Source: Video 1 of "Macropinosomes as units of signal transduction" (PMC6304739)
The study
The authors review the signalling molecules involved in macropinocytosis, the uptake of extracellular fluid into large vesicles (macropinosomes) by means of actin-rich cell surface ruffles, and its possible links to cell metabolism and growth. The movie illustrates the review with live microscopy of one cell.

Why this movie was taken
It goes with a figure on the lipid PIP3, which is made by PI3-kinase. The cell is a bone-marrow-derived macrophage (species not stated) expressing YFP-BtkPH, which binds PIP3, and CFP as the reference for the ratio, stimulated with macrophage colony-stimulating factor (M-CSF). Top panel: phase-contrast. Bottom panel: YFP/CFP ratio image of the same cell; warmer colours mean a higher ratio, i.e. more PIP3, and the background is black. There are 59 frames. No clock or scale bar is visible in the frames supplied; the frame interval, and whether M-CSF is added before or during the movie, are not stated.

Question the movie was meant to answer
Where and when does the PIP3 signal change in a stimulated macrophage, and how does this relate to the cell surface movements and vesicles seen in phase-contrast?

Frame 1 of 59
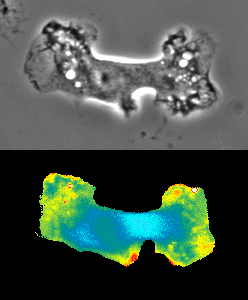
This bone-marrow-derived macrophage is already polarised and ruffling, with PIP3 enriched at its active margins. Two broad ends, full of phase-dark folds and phase-bright, probably fluid-filled vesicles, flank a smoother waist.

In macrophages generally, M-CSF activates its receptor and PI3-kinase makes PIP3 in the plasma membrane. Actin-driven ruffles curl into cups that close as macropinosomes, and PIP3 often rises sharply in these cups before phosphatases remove it. YFP-BtkPH moves from cytosol to PIP3-bearing membrane, while free CFP corrects for cell thickness. The movie asks whether PIP3 rises before, during or after ruffle folding and vesicle closure.

Here the YFP/CFP ratio is lowest through the waist and higher at both ends, peaking in small foci at the ruffling edges and in the short projection beneath the waist. Most foci are compact spots, strongest at their centre, perhaps small cups, newly closed macropinosomes or other compartments. The largest vesicle has no comparable signal, so it is probably older and has lost its PIP3. Thin regions hold more membrane per volume of cytosol, which could raise their ratio somewhat, and the thinnest outer lamella is missing from the ratio image, so its PIP3 is unknown. One frame cannot show whether M-CSF has already acted.

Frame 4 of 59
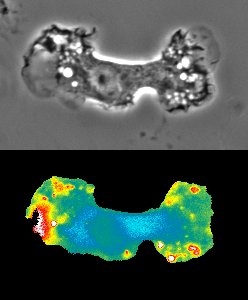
The macrophage produces PIP3 in local bursts. The strongest builds in the broad lamella at the nucleus-bearing end: its ratio is moderate at first, rises across a patch and then climbs steeply. Meanwhile the short folds crossing this sheet clear, leaving it smooth and rounded behind a dark ruffled rim, perhaps a large cup whose rim confines PIP3 while PI3-kinase outpaces the phosphatases. Closure is not visible. The patch abuts the thin zone missing from the ratio image, so its peak may be exaggerated.

Smaller foci follow separate courses. One in the far end's ruffle flares and fades within about two frames, while several compact spots appear near its lower margin. A focus at the inner border of the lamella persists. Moderate PIP3 also overlaps an irregular phase-bright compartment near the upper ruffles, possibly a closing cup or young macropinosome. As the projection beneath the waist retracts, its broad signal shrinks to one spot.

The waist and the largest vesicle remain low, supporting local control.

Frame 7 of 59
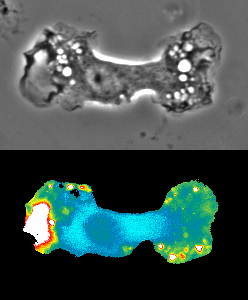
The macrophage is now confining a very strong PIP3 signal within what looks like a large circular ruffle at its nucleus-bearing end. PIP3 had already filled most of the smooth lamella by frame 5, when the upper and outer rim was dark but the inner side showed only a thin edge; the thick folds along the inner and lower sides develop in frames 6 and 7. This order suggests that PIP3 accumulates before the cup is fully walled, perhaps because the partial rim limits lipid diffusion while PI3-kinase keeps working. The cup has not visibly closed, and its signal is saturated, so any further rise is hidden.

Meanwhile the ratio falls around the nucleus, through the waist and across the far end, probably because so much YFP-BtkPH has left the cytosol for the cup. Along the upper margin, diffuse PIP3 gives way to discrete foci. At the far end, a compact patch near the upper inner shoulder flares and vanishes within about a frame, while lower foci persist. A phase-bright vesicle there enlarges without matching PIP3, perhaps by fusion with neighbours.

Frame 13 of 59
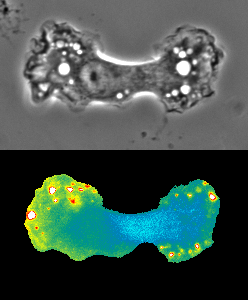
The macrophage folds down its large circular ruffle and then abruptly ends the PIP3 burst there. As the smooth floor narrows and folds crowd inward, the saturated PIP3 zone shrinks toward the lower outer corner. It persists through frame 11, fades sharply by frame 12 and is gone by 13. Irregular phase-bright compartments remain in that corner without strong PIP3, consistent with closure into macropinosomes followed by phosphatase action, though cup collapse is not excluded.

As the patch disappears, the ratio recovers around the nucleus and rises across this end, grading down toward the waist. That supports the earlier depletion idea: released YFP-BtkPH probably diffuses back into the cytosol, although PIP3 escaping through the plasma membrane could contribute.

Elsewhere, PIP3 flares beneath the upper ruffles around frames 10–11, then weakens, while an outer-margin focus intensifies at 13. The far end ruffles without a comparable burst; two of its lower vesicles seem to merge between frames 12 and 13 without a PIP3 flare.

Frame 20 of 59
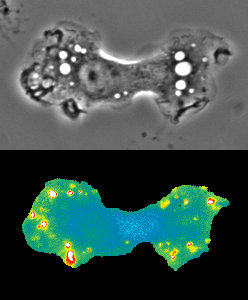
The macrophage starts a second, smaller PIP3 burst beneath the nucleus, and here the folding comes first. A PIP3-poor fold curls into a small circular ruffle by frame 17. Its ratio is then only slightly raised, but climbs through 18 and 19 to saturation at 20 as the ring darkens and narrows. The large ruffle differed, since PIP3 filled it while its inner and lower walls were still faint, so a wall may help concentrate PIP3 but need not be complete beforehand. Closure is not yet visible.

In the old ruffle's corner, PIP3 flares over a phase-bright compartment at frame 17 and nearly vanishes by 18. That compartment may have closed only then, later than the earlier note implied.

Meanwhile the high ratio across the nucleus-bearing end subsides and the far end's rises modestly, consistent with freed YFP-BtkPH spreading through the cell, though thinning could contribute at the far end. There, ruffles give way to flatter lamella with a curled corner holding a PIP3 focus, while fewer, larger vesicles, probably fused, remain PIP3-poor.

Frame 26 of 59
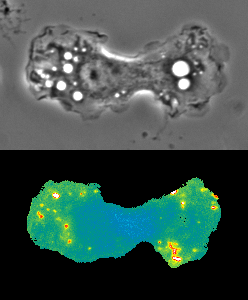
The macrophage now appears to complete the small cup beneath the nucleus, giving the clearest sequence so far. PIP3 peaks in the narrowed ring at frame 20, drops by 21 and is gone by 22, when a phase-bright, PIP3-poor oval already lies within the fold; it brightens and rounds through 23–24. The cup therefore probably sealed between the PIP3 peak and 22, though the instant is not resolved. This fits other M-CSF-stimulated macrophages, in which PIP3 spikes after a ruffle forms a circle and PI3-kinase inhibition blocks the later cup closure (PMC4310286). A separate focus beside the cup outlasts the burst.

The old ruffle's corner flashes PIP3 at 22 and again at 25, each time for about one frame. Its irregular compartments shrink as a round vesicle emerges nearby, suggesting piecemeal closure rather than a single event.

At the far end, two PIP3-poor vesicles fuse, passing through a pear shape at 22 and becoming round by 23 without a flare, so this fusion seems not to need a PIP3 burst. The lamella there spreads smoothly, then refolds, and PIP3 intensifies in its lower inner ruffles from 24.

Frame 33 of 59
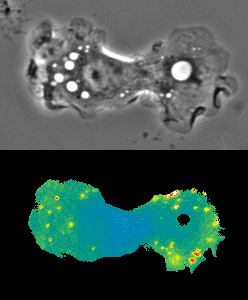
The macrophage flattens its far end into a broad lamella, then curls new folds from its edge as PIP3 production moves there. In the lower inner ruffle, a PIP3 patch persists through frame 28 and has largely dispersed by 29; a small, round, PIP3-poor vesicle lies near that site by 30–31, again consistent with lipid clearance before a macropinosome rounds up. A second focus at the margin lengthens into a saturated band by 31 as a lobe protrudes, then breaks into foci near the dark folds. On the upper margin beside the waist, a ruffle thickens over 28–31 and balls up at 32; only at 32–33 does PIP3 spread along it, so folding leads there.

The two largest vesicles join at 31 and round up by 33, and two vesicles beside the nucleus fuse from 29, again without a flare. The widening central gap in the ratio image probably means the merged vacuole displaces most cytosol, so weak PIP3 on it could be missed.

The nucleus-bearing end ruffles vigorously without a large PIP3 burst, though ruffles lifting out of focus may hide some signal. Its strong upper focus fades after lasting some twenty frames in nearly the same place, so it is probably a compartment rather than a measure of ruffling.

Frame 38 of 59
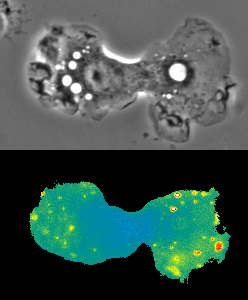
The macrophage's far end spreads smoothly along its upper margin while folding its lower margin into cups. At the outer corner, a C-shaped ruffle closes into a loop by frame 35, but PIP3 is only faint there at 37 and rises sharply at 38 directly over the loop. In the neighbouring lobe a fold likewise closes into a narrow loop by 35–36, and a moderate PIP3 patch covers it only at 38, apart from a diffuse patch at the lobe's base that peaks near 34. As beneath the nucleus earlier, folding precedes the burst; sealing is not visible. PIP3 along the upper ruffle beside the waist peaks at 34 and is nearly gone by 36 as that ruffle flattens, leaving no visible vesicle, so a burst does not guarantee uptake.

The merged vacuole narrows by about a tenth, probably by losing water and solute, and the gap in the ratio image fills with near-background ratio by 38. This supports cytosol displacement as the gap's cause and shows no clear PIP3 enrichment on the vacuole.

A flare in a fold above the nucleus lasts about two frames, whereas two upper far-end foci have persisted since well before this interval. Such compact, long-lived spots could be internal compartments as easily as sites of sustained synthesis. The nucleus-bearing end also curls a loop at its outer edge with only modest PIP3.

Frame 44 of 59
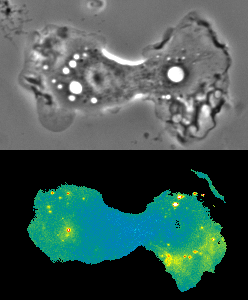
The macrophage completes the outer-corner cup. PIP3 peaks over its closed loop at frame 38 and is gone by 39. The loop then rounds into a vesicle, which leaves a hole in the ratio image from 41, as expected if its fluid displaces cytosol. Sealing was therefore probably near the PIP3 peak, as beneath the nucleus.

In the neighbouring lobe, tip PIP3 also vanishes by 39 and a round vesicle is clear by 40–41. The patch at its base instead strengthens to about 42, then spreads as folds and phase-bright compartments crowd in, suggesting PI3-kinase stays active there through repeated cupping.

Along the upper far margin, a dark ruffle thickens enough to be measured by 44, and its ratio is low: direct evidence for ruffling without much PIP3.

Near the nucleus, two vesicles fuse from 40; an adjacent focus brightens afterwards but predates their contact. A smooth lobe protrudes below from 42, unmeasured.

The vacuole's gap reopens without enlargement, so my displacement explanation is incomplete; low signal probably contributes.

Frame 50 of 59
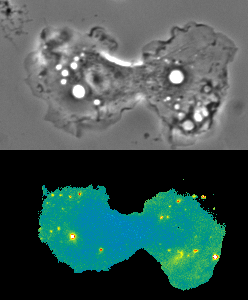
The macrophage completes macropinosomes in the lower far ruffle as PI3-kinase activity there wanes. The base patch condenses into one strong focus at frame 47, then fades and spreads by 50; over the same frames the irregular compartments become round, PIP3-poor vesicles, again consistent with lipid clearance after sealing. At the adjacent outer folds, a focus appears at 47 and is saturated at 50, either further cupping or a separate compartment.

Near the nucleus, the largest vesicle absorbs its lower neighbour around 45 and is round by 47. The adjacent focus is saturated at 44–45, dims by 47 and brightens again from 48, when nothing fuses. Its first peak coincides with the fusion but its second does not, so the link is uncertain. It stays near the vesicle, suggesting an internal compartment, although autofluorescence is possible.

One long-lived upper far focus moves inward from 48 and dims by 50, so it was probably a travelling compartment. The far vacuole keeps shrinking and is now nearly 30% narrower than just after its fusion; macrophage macropinosomes are known to shrink by losing sodium and chloride (PMC9203271), though this movie does not test that.

The thick upper far ruffle flattens, and the nucleus-bearing end's lower lobe widens into ruffled lamella, both without a detectable burst where measurable.

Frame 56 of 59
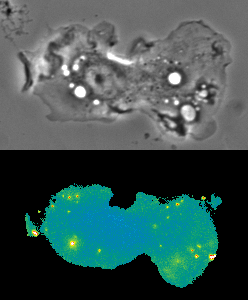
The macrophage runs another PIP3 burst at the far end's outer folds. As the folds crowd together, foci multiply there from frame 52 and merge into a strong patch by 54–55. By 56 only small foci remain beside a compact cluster of phase-bright compartments, consistent with cup closure and rapid lipid removal. The neighbouring marginal focus stays saturated even as these folds withdraw, so it is probably a separate, long-lived structure rather than a cup.

In the lower ruffle, several vesicles consolidate into one large vesicle by 53, probably by fusion, with no PIP3 burst over it. Its gap in the ratio image closes by 56 although it stays large, perhaps because it moves into thicker cytoplasm. An elongated fold below encloses a loop with only modest PIP3.

The nucleus-bearing end extends an outer lobe and folds it into a thick ruffle. Its measured ratio is low through 54, then a focus appears at its base at 55 and saturates at 56, after the fold, with no visible closure. The lobe beside the waist also rolls into a thick dark ruffle at 52–55 and relaxes by 56 with no PIP3 rise in its measured part, so folding alone does not bring a burst.

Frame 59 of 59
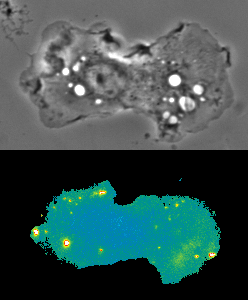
The macrophage is still making macropinosomes as the movie ends. In the lower far ruffle, PIP3 rises modestly over the fold's loop at frame 57 and weakens by 58, while two compartments take shape there and become round, PIP3-poor vesicles by 59. A saturated burst is therefore not required. At the outer folds, the vesicle from the earlier burst is already round at 57; PIP3 flares at 57–58 over small folds just beside it and is gone by 59, with no separate new vesicle resolved.

At the nucleus-bearing end, the lobe beside the waist folds again, and this time PIP3 appears with the new fold at 57 and intensifies through 59, with neither clearly leading and no visible closure.

The outer ruffle's focus enlarges as the ruffle's base curls into a hook by 58 and collapses into a compact fold by 59. It therefore may belong to this folding, although no vesicle appears. The strong focus near the nucleus drifts outward while its neighbouring vesicle barely moves, which weakens their supposed link.

The broad contrast between ends and waist seen at the start has almost gone. Overall, transient, local PIP3 often accompanies cup completion and clears before vesicles round up, but ruffling and vesicle fusion proceed without large bursts.

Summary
The macrophage drinks fluid by folding ruffles into cups that close as macropinosomes. In macrophages generally, M-CSF drives PI3-kinase to make PIP3 in this membrane and phosphatases remove it. Here PIP3 rose in local bursts at the two ruffling ends. A large circular ruffle at the nucleus-bearing end was filled by frame 5, stayed bright through 11 and lost its signal by 13. A smaller cup beneath the nucleus peaked at 20, cleared by 22 and left a round vesicle by 24. Large bursts then moved mainly to the far end: its outer-corner cup peaked at 38 and cleared by 39, and its lower and outer folds flared repeatedly until 58. PIP3-poor vesicles rounded up and fused, including the two largest at 31–33. The waist had no burst, but the broad ratio difference between it and the ends, large at frame 1, almost disappeared as the waist roughly doubled in width; thickness, bleaching or a real evening-out of PIP3 could explain this. The cell was still making macropinosomes at 59.

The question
Partly answered. PIP3 rises in folding ruffles and cups, probably peaks near closure and usually clears before a round vesicle appears, most clearly in frames 17–24 and 35–41. Folding came first in these cups and in an upper ruffle (28–34), but PIP3 filled the large ruffle while its inner and lower walls were still faint (4–7). Other work also finds early PI3-kinase activity throughout ruffles, a late peak around closure, and ruffling but no sealing when PI3-kinase is blocked (PMC8355319). Neither fold nor burst guarantees uptake: the upper ruffle flared at 34 and flattened without a visible vesicle, another folded at 52–55 with no measured rise, and vesicles formed after only modest PIP3 at 57–59. Sealing itself was never resolved, thin lamellae went unmeasured and saturation hid true peaks. Without a clock, a known M-CSF addition or inhibitors, durations and cause remain open.

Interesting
First, the ratio fell around the nucleus during the large burst (frame 7) and recovered as it ended (13). The cup may draw YFP-BtkPH from the cytosol, so the probe might also buffer PIP3. I am moderately sure. Varying probe expression and measuring cytosolic YFP would test this.

Second, many small foci do not follow folding: dozens last ten frames or more, including one near the nucleus from about 24 to 59 that brightened and dimmed, and one upper far focus that travelled inward from 48. They may be PIP3-bearing compartments, probe aggregates or autofluorescence; I am unsure which. A PIP3-blind mutant probe, untransfected cells, endosome markers and PI3-kinase inhibition would separate these.

Third, the fused vacuole shrinks steadily and is nearly 40% narrower at 59 than at 33, so about three-quarters of its volume is gone if it is a sphere, with no visible splitting. It probably loses salt and water, as macrophage macropinosomes do through sodium and chloride channels (PMC9203271), although fine tubules could escape notice. The shrinkage is fairly sure, the mechanism is not. Labelled dextran with ion-channel or PIKfyve inhibitors would test it.

